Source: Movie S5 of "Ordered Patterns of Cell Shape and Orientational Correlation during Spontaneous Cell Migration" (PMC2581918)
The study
The authors film single Dictyostelium discoideum cells crawling with no chemoattractant or nutrients, at low density, in the vegetative or the starved state. They trace each cell's outline over time and compare wild-type cells with cells in which PTEN and/or PI3-kinase is lost or inhibited.

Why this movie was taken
It is one of several example movies of untreated wild-type (AX-2) cells, here a starved cell, kept without nutrients for about 6 to 7 h before filming. The imaging is phase contrast with a 20x objective, at room temperature (22 °C); it is a single grey-scale panel with no fluorescent marker. The paper states that images were taken every 1 s over recordings of about 500 to 600 s, but this file has 301 frames, so the real time per movie frame is uncertain. No clock or scale bar is visible in the two frames checked.

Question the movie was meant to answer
How does the outline of a starved wild-type cell change over time when no external cue is given, and how does the cell move meanwhile?

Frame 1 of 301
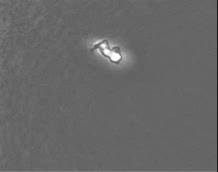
A lone starved Dictyostelium amoeba has to generate its own polarity here, since no chemoattractant or neighbouring cell tells it where to go. In such cells, branched actin polymerisation, driven by Arp2/3 and promoted by Ras and PI3-kinase signalling, pushes out pseudopods. Myosin II contracts the cortex at the flanks and rear, and PTEN removes PIP3 there, which helps confine protrusion to the front. This circuit is excitable, so it can fire without an external cue. After 6 to 7 h of starvation, cells typically become more elongated and polarised as they prepare to aggregate. The movie asks how such a cell's spontaneous protrusions and retractions are ordered, and how that order turns into movement.

The cell is already elongated, but its outline is irregular. Most of its volume sits in a thick, rounded end, which looks bright in phase contrast, and a narrower neck joins this to a thinner end that splits into two projections. A small, thin lobe also bulges from the flank beside the thick end, so protrusive sites probably coexist and compete. The forked end may be an advancing front with split pseudopods, or a tail still stuck to the substrate; one frame cannot tell which.

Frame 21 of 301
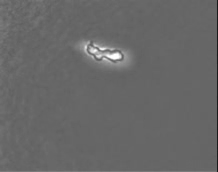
The forked thin end is behaving as a front, which favours the first of the two options in the earlier note. It extends first as a thin process, up to about frame 8. Its tip then stops advancing and widens into a rounded lobe, which thickens and brightens by frame 21. The simplest reading is that actin polymerisation pushes out a thin pseudopod and cytoplasm then fills it, probably helped by cortical contraction further back, though phase contrast shows neither actin nor myosin.

The side branch of the fork persists as a small lobe behind the tip, while the separate lobe beside the thick end has merged into the body outline by about frame 8. This fits protrusions competing, with activity concentrating at one end. The sharp shoulder on the body also flattens, so the cell straightens. The thick end has barely moved, so the cell has mostly lengthened and redistributed its volume; the rear has yet to follow. A small new spike at the tip may be the next protrusion.

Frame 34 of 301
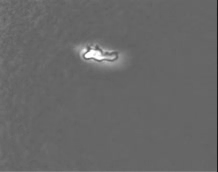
The rear has now begun to follow, so the lengthening noted earlier is turning into movement of the whole cell. Until about frame 27 the old thick end holds its place. The front then fills and brightens while the rear dims and narrows, and by frame 34 most of the thick cytoplasm lies in the front half. The rear edge draws in mainly after frame 30, slightly more than the front advances, so the cell shortens a little. Myosin II contraction at the rear, with release of adhesion there, probably drives cytoplasm forward; brightness is only a rough guide to thickness, and part of the front may simply have rounded up.

The tip spike has not become the next main pseudopod, as the earlier note suggested it might. It stays short, as does a flank bump that appeared by frame 23, while the leading edge advances beside them as a broad, blunt lobe. The lower side lobe is absorbed into the body. Several sites thus start protrusions, but few grow.

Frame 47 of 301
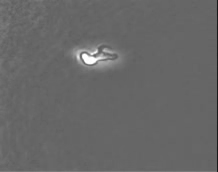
The cell shifts more of its cytoplasm into the front, while its rear stays anchored and thins into a tapered tail. The rear tip barely moves and the leading edge advances only modestly, so rear retraction has paused. Cortical contraction is probably squeezing cytoplasm forward before the tail's adhesions release.

The earlier dismissal of the tip spike now looks premature: a lobe emerges at its site, briefly making the front two-lobed around frame 41. This lobe then fills and the notch between the two closes, leaving one thick, rounded front by frame 47. The competing protrusions are therefore merged rather than one being withdrawn.

The flank bump also grows, from about frame 38, into a thin process that bends toward the tail. It stays dark, suggesting that little cytoplasm enters it. It is probably a lateral pseudopod outside the main forward flow, though a trailing fold of thin membrane is possible. Protrusion is thus not confined to the front, but bulk flow is.

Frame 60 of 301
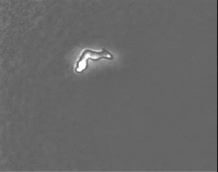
The cell is turning: it builds a new pseudopod at one corner of its front rather than pushing the whole blunt edge onward. The front broadens by frame 49, and a small dark tip appears at the corner by frame 51. This tip lengthens through frame 56, then thickens and brightens by frame 60, leaving the cell sharply bent. The order repeats the one seen at the start, a thin protrusion first and filling afterwards, and fits local actin polymerisation followed by cytoplasmic inflow. The bright mass left behind the bend dims as the new front fills, which supports forward flow. In other studies of Dictyostelium, new pseudopods often arise from existing ones, so turns need no external cue.

The lateral process shortens steadily and is nearly resorbed, without ever filling, so it behaves as a losing protrusion. The tail tip advances modestly and becomes blunter, suggesting that retraction has resumed, probably through myosin II contraction and gradual loss of adhesion.

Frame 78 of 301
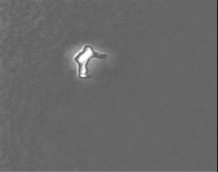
The cell drains its tail faster than it detaches it. Between frames 63 and 69 the rear collapses into a thin, dark strand as the thick cytoplasm gathers in the front half, but the tail tip creeps in only slightly. Rear contraction is probably driving the contents forward while residual adhesion holds the tip, so the retraction that the last note saw resuming is slow.

The cell then swells at the old bend into a smooth, rounded lobe that is thick from the outset. This lobe may be pushed out by cytoplasm arriving from the tail rather than by a thin actin-driven pseudopod, though rounding of the cell body could look similar.

The leading end instead repeats the familiar order: a thin process appears by frame 69, lengthens by 72, and fills and broadens by 78. A small flank projection also forms but has become a blunt corner. The cell thus has several outgrowths, and forward extension continues from the leading end.

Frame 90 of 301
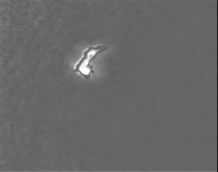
The cell keeps the same front and loads it with cytoplasm, but the loaded front widens rather than advancing. The narrow waist behind the leading end fills by about frame 86, and the thickest region shifts from the old bend into the front. The rounded lobe at the bend shrinks into a tapering rear. It was therefore a transient bulge, consistent with passing cytoplasm or body rounding rather than a lasting new pseudopod.

At the front, a thin side process lengthens until about frame 84, then shortens to small spikes without filling, while a new spike appears at the opposite corner by frame 88. The front is probably trying several actin-driven protrusions without yet committing to one.

The tail strand barely shortens, but its tip swings steadily sideways as the body straightens. This weakens the earlier idea that adhesion fixes the tip in place; the strand may be weakly attached and pulled along by the changing body, or remodelling itself.

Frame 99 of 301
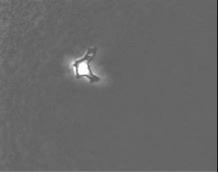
The cell ends its indecision by committing to one new pseudopod, which turns the front again. A fine tip appears at the spiky side of the front by frame 95, broadens into a dark, thin wedge by 96, and by 99 has become a foot-like lobe with a widened end. It is still dark, so it is at the thin, probably actin-driven stage that has usually preceded filling. It arises close to where the earlier side process had shrunk to spikes, so that region was probably still primed to protrude rather than simply having lost. At the opposite corner, a hair-thin extension visible at frame 93 is gone by 95, leaving only a short stub.

Meanwhile the rear empties: its bright region shrinks, the tail shortens and blunts, and the cytoplasm gathers into one compact mass at the old front. Rear contraction probably drives this, though body rounding could contribute. The shortening supports weak tail attachment. The new pseudopod has not yet drawn the main mass along.

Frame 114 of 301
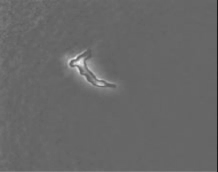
The cell now commits cytoplasm to the new pseudopod, completing the turn and stretching into a long, thin form. The pseudopod advances steadily as a thin, dark-tipped process. It opens into a wider strand with a bright patch behind its tip by frame 107, and that patch is larger and nearer the tip by 114. Over the same period the compact mass at the old front shrinks and dims, so cytoplasm is probably flowing into the pseudopod, although flattening of the body would also dim it. Extension still runs ahead of filling, as in earlier cycles.

The rear barely follows: the tail narrows and loses its small bright patch, but its tip draws in only slightly. Some attachment probably remains, so the weak attachment suggested earlier is less certain.

The two corners on the outer side of the old front merge into one blunt knob that pushes slightly outward. This may be a weak competing protrusion or cortex left behind as the body drains.

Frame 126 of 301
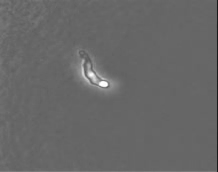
The cell now pumps its contents into the new pseudopod, but the loaded front does not advance. The bright patch behind the tip grows as the old front drains. Between frames 122 and 124 the thin tip widens and fills abruptly, and by 126 it is a compact, very bright knob drawn slightly back toward the body. Rear contraction and cortical tension probably drive the inflow. The withdrawal suggests that the tip detached and rounded up, perhaps lifting off the substrate, which would also exaggerate its brightness. A pressure-driven bleb is possible, though a bleb should push the edge outward.

The outer knob shrinks from about frame 120 and is absorbed by 124, favouring the earlier idea that it was leftover cortex rather than a lasting competitor. As it goes, the tail swings into line with the body, and by frame 126 the tail tip draws in. The T-shaped cell thus becomes a single shorter, curved axis, with its volume strongly biased toward the new front.

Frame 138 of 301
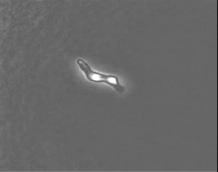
The cell restarts its stalled front: the rounded knob becomes the base for a new pseudopod, so its earlier withdrawal was a pause rather than a collapse. The knob first swells, then a pointed tip emerges by frame 130 and lengthens. It fills by 134, within a few frames of appearing, so filling follows extension more closely than in the last cycle. A thin, dark tip then angles off its end and widens into a wedge by 138. Probably actin polymerisation keeps restarting at or near the existing tip, steering the cell in small turns.

The cytoplasm now sits in two bright masses joined by a narrow waist, the forward one lying in the new pseudopod. Contents are probably being squeezed forward through this constriction, although the waist may simply be a thinner stretch of cell.

The tail tip draws in mainly before frame 130, then nearly stalls while the strand in front of it darkens and thins. By 138 it has swung outward as the body straightens, which again argues against a firmly fixed tip.

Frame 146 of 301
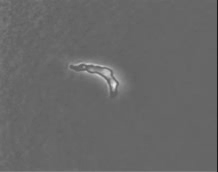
The cell turns again and moves its cytoplasm into the pseudopod that was just starting at frame 138. The thin wedge lengthens and bends until about frame 141. Its tip then gains little ground and swings sideways while the region behind it fills, so extension and filling again occur in sequence. By frame 146 the brightest part lies in this new front, and both older bright masses have faded. The waist between them widens by frame 143, so it was a passing constriction. Forward flow probably explains the shift, but the whole cell also lengthens and dims, so thinning or flattening contributes.

The rear does not retract. The tail swings outward, darkens and tapers as the body arches the opposite way, which strengthens the case for a weakly held tip. Slack or bending in the cortex could move it, though a small rear protrusion is possible. A corner on the outer flank of the filled front, clear by 145, may be a new protrusion site or simply a bend under pressure.

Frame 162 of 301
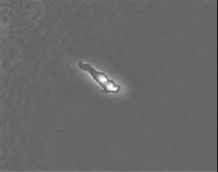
The cell turns back the other way: its new pseudopod bends toward the outer side of the arch, and the cell then contracts from both ends into a shorter, straighter form. The tip extends as a thin, dark process until about frame 151, angling outward into a foot by 154. Cytoplasm enters from behind between 154 and 157, and by 162 the front is a bright, thick lobe. A bump on the outer flank, visible by 157, merges with this lobe as the gap between them fills, leaving only a shallow notch.

Filling again brings no advance. The leading edge draws back slightly after 154, as it did around frame 126, so cortical tension probably outweighs protrusion and adhesion here. The tail holds until about 154, then retracts, fastest after 159, as a dark, emptied strand. This fits myosin II contraction with late release, though elastic recoil could contribute.

The corner noted at 146 smooths away by 149, so it was more likely a passing bend than a lasting protrusion site.

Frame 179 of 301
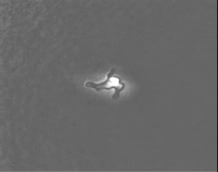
The cell splits its front between two thin pseudopods that point nearly opposite ways, and has not yet chosen between them. The first grows from a front corner by frame 168 and lengthens through 171. Its tip then swings back toward the tail while its base stays in place, making a hook that thickens somewhat by 179. A tip that swings this freely is probably weakly attached, though curved growth could contribute. The second emerges from the opposite shoulder by frame 173 and lengthens to 179. Both remain dark, so actin polymerisation has probably extended them before much cytoplasm enters.

Meanwhile the two bright masses fuse by about frame 165 and become a compact mass between the pseudopods, probably through rear contraction and body rounding. The tail tip draws in slowly, then swings sharply sideways between 176 and 179 as the body turns. That argues against firm anchoring; release of a remaining attachment or recoil of a bent cortex could explain its speed.

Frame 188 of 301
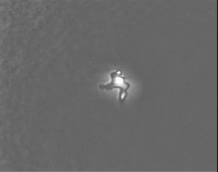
The cell still has not chosen between its two pseudopods, but the hooked one now looks the stronger competitor. It straightens and lengthens until about frame 183, then stops gaining ground while its interior brightens, most clearly by 188. This again fits actin-driven extension followed by cytoplasmic inflow. The opposite pseudopod bends over toward the front side of the body, and its tip rounds into a small bright knob by frame 183. The knob stays close to the body and joined to it by a dark neck, so it may have received some cytoplasm, or may have detached from the substrate and rounded up, which would exaggerate its brightness.

The tail shortens throughout, faster after frame 183, and darkens as it empties, while the main mass shifts slightly away from it. Myosin II contraction with release of adhesion probably drives this. Rear retraction therefore continues without a single settled front, with most cytoplasm still held in the central body.

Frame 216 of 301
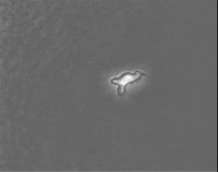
The cell resolves its competition in favour of the pseudopod that had rounded into a knob, so the last note's preference for the hooked one was wrong. By frame 193 a thin, curved process with a dark tip has extended rapidly from the knob's side of the body. Its tip then gains almost no ground while the process thickens and brightens through 207, which again fits actin-driven extension followed by cytoplasmic inflow. The tip splits by 211 and advances again by 216.

The hooked pseudopod is still well filled at 197–202, then narrows at its base, dims and shortens to a stub. A small spike at its end does not rescue it. Filling therefore does not commit the cell: its contents probably drain back into the body under cortical tension.

The tail snaps in by 193, suggesting release of adhesion, but re-extends modestly by 197 and then holds. That could be a weak new protrusion or reshaping as the body shifts.

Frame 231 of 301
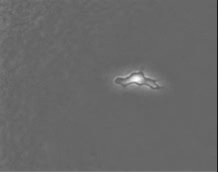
The cell turns its front once more and this time moves its body along with it. The split tip first fills and bends by frame 219. By 221 it carries a small spike and a broader dark lobe, and only the lobe grows, extending as a thin, dark process through 226 while the spike fades into its base. By 231 the process has widened and its interior has brightened, with a fine point at its end. Extension and filling are again largely separate steps: the process gains most of its length by about frame 228, and its tip gains little ground while the interior brightens. This fits actin-driven extension that slows before cytoplasm flows in, as in several earlier stalls.

Behind it, two bright masses fuse by 226 near the old front, so cytoplasm has probably moved forward. The side stub, probably the remains of the hooked pseudopod, shrinks to a corner, completing its loss. The tail tip darkens into a knob and draws in slowly after about 223, consistent with rear contraction against some remaining adhesion. A three-armed cell thus becomes a single, gently arched axis.

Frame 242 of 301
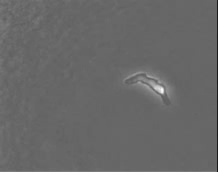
The cell turns again, and this time extension, filling and rear retraction run together, so it translocates as well as reshaping. Beside the fine point at the old tip, a dark lobe buds by frame 233 and lengthens steadily at an angle through 242, probably by local actin polymerisation. A bright patch appears just behind it by 235 and enlarges while the central mass fades, most clearly after 238. Cytoplasm is therefore probably flowing forward, although flattening of the body would also dim it. The new tip stays thin and dark ahead of the filled region.

The fine point lengthens into a hair-thin process, probably a filopodium, which is still fully extended at frame 239. By 240 it has collapsed abruptly, leaving at most a small dark hook against the flank, and it is gone by 242 without filling, so early length did not make it the winner.

The tail draws in throughout and loses its knob, consistent with myosin II contraction and progressive release of adhesion. The cell becomes a slender crescent with its thickest cytoplasm near the front.

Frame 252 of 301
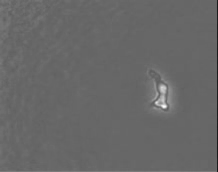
The cell pulls its rear in strongly while its front widens instead of lengthening, so it shortens and straightens from a crescent into a compact, fork-fronted form. The coupling seen at frame 242 has therefore become uneven. The tail draws in and swings round until about frame 249, then slows, leaving a dark, emptied strand. Myosin II contraction with adhesion release probably drives this, and the wide swing suggests a weakly held tip.

A bright patch enters the thin front by 244 and grows, while a small dark foot turns outward at its tip. The foot shrinks to a corner as the whole end broadens by 249. The bright mass behind it stays almost in place and dims by 252 as the front brightens, consistent with cytoplasm passing forward.

By 252 the front has two corners: a bright outer knob and a thin, dark point on the inner side. The point is probably a new actin-driven protrusion, so the front may be splitting again, with no winner yet.

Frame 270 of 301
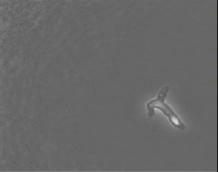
The cell splits its front into two pseudopods, then puts most of its cytoplasm into one. Both corners push out thin, dark tips by frame 255, confirming that the inner point was a real protrusion. Local actin polymerisation has probably fired at two sites almost together. The inner pseudopod stops by about 258 and stays a bent, dark hook, while the outer one lengthens steadily until about 267 and then stops.

The rear mass empties into the fork by 258. A bright patch then appears near the outer tip at 264 and grows through 270 as the fork dims. Cytoplasm has probably passed along the strand between them, although local thickening and flattening of the body would look similar. The tip advances for only about three frames after filling begins, so extension and filling overlap briefly before the tip stalls.

The tail shortens and swings toward the outer side, mostly before 264. Myosin II contraction and weak attachment could explain this. The cell is now three-armed, its losing pseudopod not yet resorbed.

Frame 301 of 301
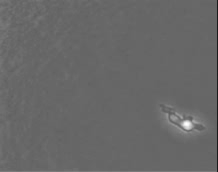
The cell finishes resolving its fork: it commits its cytoplasm to the outer pseudopod and drags the loser into its rear. The hooked inner pseudopod shortens from about frame 280, and its remnant ends up as a dark prong beside the tail, which shortens and swings into line behind the body. Myosin II contraction probably drives this withdrawal, with weak adhesion letting the tail swing.

At the front, the bright region enlarges while the tip gains almost no ground, so the stall lasts until a small dark tip appears at about 279. This grows into a thin process angled off the old front by frame 285. By 291 it has become a bright knob with no net advance, so filling again accompanies a stall. A new dark tip leaves the knob by 296 and lengthens through 301 as the knob grows and the mass behind it fades, consistent with forward flow, though rounding would exaggerate the brightness. Small projections persist on the knob's flank, so other sites are probably still trying.

The cell thus ends the movie as it moved throughout: repeated extension, filling and turning at an existing front, with intermittent rear retraction and no external guide.

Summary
A starved Dictyostelium cell crawls without a cue by repeating a cycle: a thin pseudopod extends, cytoplasm fills it, and the rear draws in. Arp2/3-driven actin polymerisation and myosin II contraction probably power this cycle, but phase contrast shows neither. The cell first advances with its initial front (frames 1–47), turns by corner pseudopods (49–60, 95–114), then repeatedly stalls and re-extends near its tip (122–162). Two opposed pseudopods compete from 168; both gain cytoplasm, but the hooked one shrinks to a stub by 216. The cell then turns and translocates more effectively, with extension, filling and rear retraction overlapping at 233–242. Its front splits again by 255; the outer branch takes the cytoplasm and the loser withdraws into the rear (280–301). Overall, the cell stays mostly elongated but alternates between bent, forked, three-armed and compact forms. Its heading changes greatly: it ends well away from its start, on a course roughly opposite to its first.

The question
The movie answers partly. It clearly shows that the outline changes by ordered local extensions and retractions around a mostly elongated body. New pseudopods usually arise at or near the existing front (frames 51–60, 95–114, 130–138, 233–242), sometimes as competing pairs (173–216, 255–301). Their order shapes the path. Successive leading pseudopods first turn the cell in one rotational sense, through about half a circle, by frame 134, and the cell ends little more than half a cell length from its start. Later turns go both ways (134–301), and it travels about two cell lengths. In other starved cells, split pseudopods tend to alternate left and right, which keeps the path straight (PMC2668753). Rear retraction is intermittent (27–34, 154–162, 242–252). Companion starved wild-type movies labelled elongating and oscillating follow straighter paths: net displacement is about 0.9 and 0.75 of path length, against 0.6 here. This cell is probably the set's rotating example, though its turns keep one sense only early on. One cell, uncertain frame timing and no scale bar prevent measuring speed or periodicity, or saying how typical this pattern is. No molecular mechanism can be read from it, and no mutant is shown for comparison.

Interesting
1. Extension and filling are largely separate steps: a tip usually stalls around the time it fills (frames 113–126, 154–162, 228–231, 267–278, 285–291), and the next outgrowth often leaves at an angle. At 233–242 a new lobe extends while the region behind it fills. In other starved cells, a pseudopod grows for about 13 s and stops abruptly, and the next usually starts soon after (PMC2668753). The pattern here is clear; whether tension, lost adhesion or lost actin growth stops the tip is a guess. Interference reflection imaging with an actin reporter such as LimE-GFP could test it.

2. Cytoplasmic filling does not commit the cell: the hooked pseudopod fills by 197–202, then shrinks by 216. Commitment may need sustained Ras signalling or firm adhesion. PIP3 alone is less likely to decide, since starved cells lacking pi3k1/2 split pseudopods much like wild type (PMC2668753). I am confident of the loss, unsure of the reason. Imaging Ras and PIP3 reporters in competing pseudopods, with PI3-kinase inhibition, could test this.

3. The tail swings sideways (80–90, 141–146, 176–179) and retracts irregularly, so it may be only weakly or intermittently attached. The movement is clear; the adhesion state is inferred. Interference reflection and traction force imaging could test this, with myosin II-null cells showing whether retraction needs contraction.

